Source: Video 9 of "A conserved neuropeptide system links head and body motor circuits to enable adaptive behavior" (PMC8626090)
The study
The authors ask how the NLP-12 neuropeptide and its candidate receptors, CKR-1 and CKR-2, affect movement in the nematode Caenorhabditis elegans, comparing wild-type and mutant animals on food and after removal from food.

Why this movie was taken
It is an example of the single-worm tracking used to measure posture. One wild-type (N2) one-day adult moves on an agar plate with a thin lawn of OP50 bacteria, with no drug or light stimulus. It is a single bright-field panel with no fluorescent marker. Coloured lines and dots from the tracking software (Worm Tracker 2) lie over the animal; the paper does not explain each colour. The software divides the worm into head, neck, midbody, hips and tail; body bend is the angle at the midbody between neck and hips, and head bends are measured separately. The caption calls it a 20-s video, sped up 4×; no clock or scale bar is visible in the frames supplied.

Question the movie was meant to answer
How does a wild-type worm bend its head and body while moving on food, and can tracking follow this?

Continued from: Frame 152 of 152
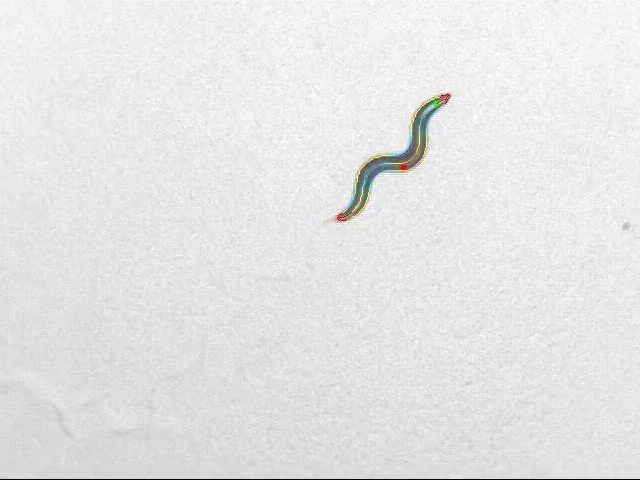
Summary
A wild-type worm crawls on food by alternating dorsal and ventral contraction and passing each bend from head to tail. From other work, head motor neurons (SMD, RMD) swing the head, and cholinergic and GABAergic motor neurons, helped by stretch feedback, carry the wave along the body. NLP-12 from DVA can tune this circuit, but in other work its loss barely affects well-fed crawling and matters after food removal (PMC4148232). I give frames because no clock is shown. If the 152 frames span 20 s of real time, one undulation (about 22 frames) lasts about 3 s, close to the roughly 0.5 Hz reported elsewhere (PMC7014571); 80 s would make it implausibly slow.

From frames 1 to 118 the worm crawled forward, with bends nearly fixed on the agar. It was fastest around frames 62–76, while one deep head bend travelled to the midbody (69), reached the hips (78) and ran off the tail (88 to about 93). It then slowed progressively and nearly stopped. The jumps at frames 41–42 and 77–78 were stage recentring. It reversed nearly a fifth of a body length (118–130) and crawled forward again to frame 152. Judged against an old track kink, its net displacement was about 1.8 body lengths with nearly constant heading.

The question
The movie answers partly. On food, this worm alternates head bends that turn the anterior through about 70–100°, most of which become neck bends and then shallower midbody bends of about 47–82°. Midbody angle rises at crests and falls at changeovers (frames 16–35, 69–78). The head also moves faster than, and partly independently of, the body (88–121), so separate measurements make sense. Tracking followed the outline through ordinary crawling and the brief reversal, and the overlay was dropped only in the two recentring frames (41, 77). No angles are displayed; those given here are turning angles along the body axis, not the tracker's own values. One undisturbed wild-type animal cannot show any role for NLP-12, CKR-1 or CKR-2, or any effect of food.

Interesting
1. Small head flicks ride on the slower half-waves (frames 62, 76, 88, 102), and as the worm slowed, one larger head swing (101–112) never passed the neck. That matches SMD-driven head-casts, which become commoner when crawling slows (PMC7014571). I am confident of the movements but not of the cells; RMD could drive the quickest flicks. Test: image faster at higher magnification, record SMD and RMD calcium, and silence each.

2. Deep head bends stayed deep as they passed along the body. The bend at frame 62 fell from about 100° at the head to 82° at the midbody and then held; the one made on resuming (140) was following the same course. Across eight half-waves, deeper head bends tended to give deeper midbody bends, but without the deepest one the trend is weak. The head may set depth, with stretch feedback preserving it; following its own track could also contribute. Test: evoke head bends of different depths optogenetically, then compare propagation on smooth agar in wild type and in worms with DVA silenced.

3. The worm lost speed for about 30 frames before reversing (88–118), and head bending continued through the switch (130–140). A stalling body wave may free the head and precede the change of direction. The reversal is clear; the link is a guess from one event. Test: analyse many spontaneous reversals, with AVA and AVB calcium imaging alongside head angle and speed.

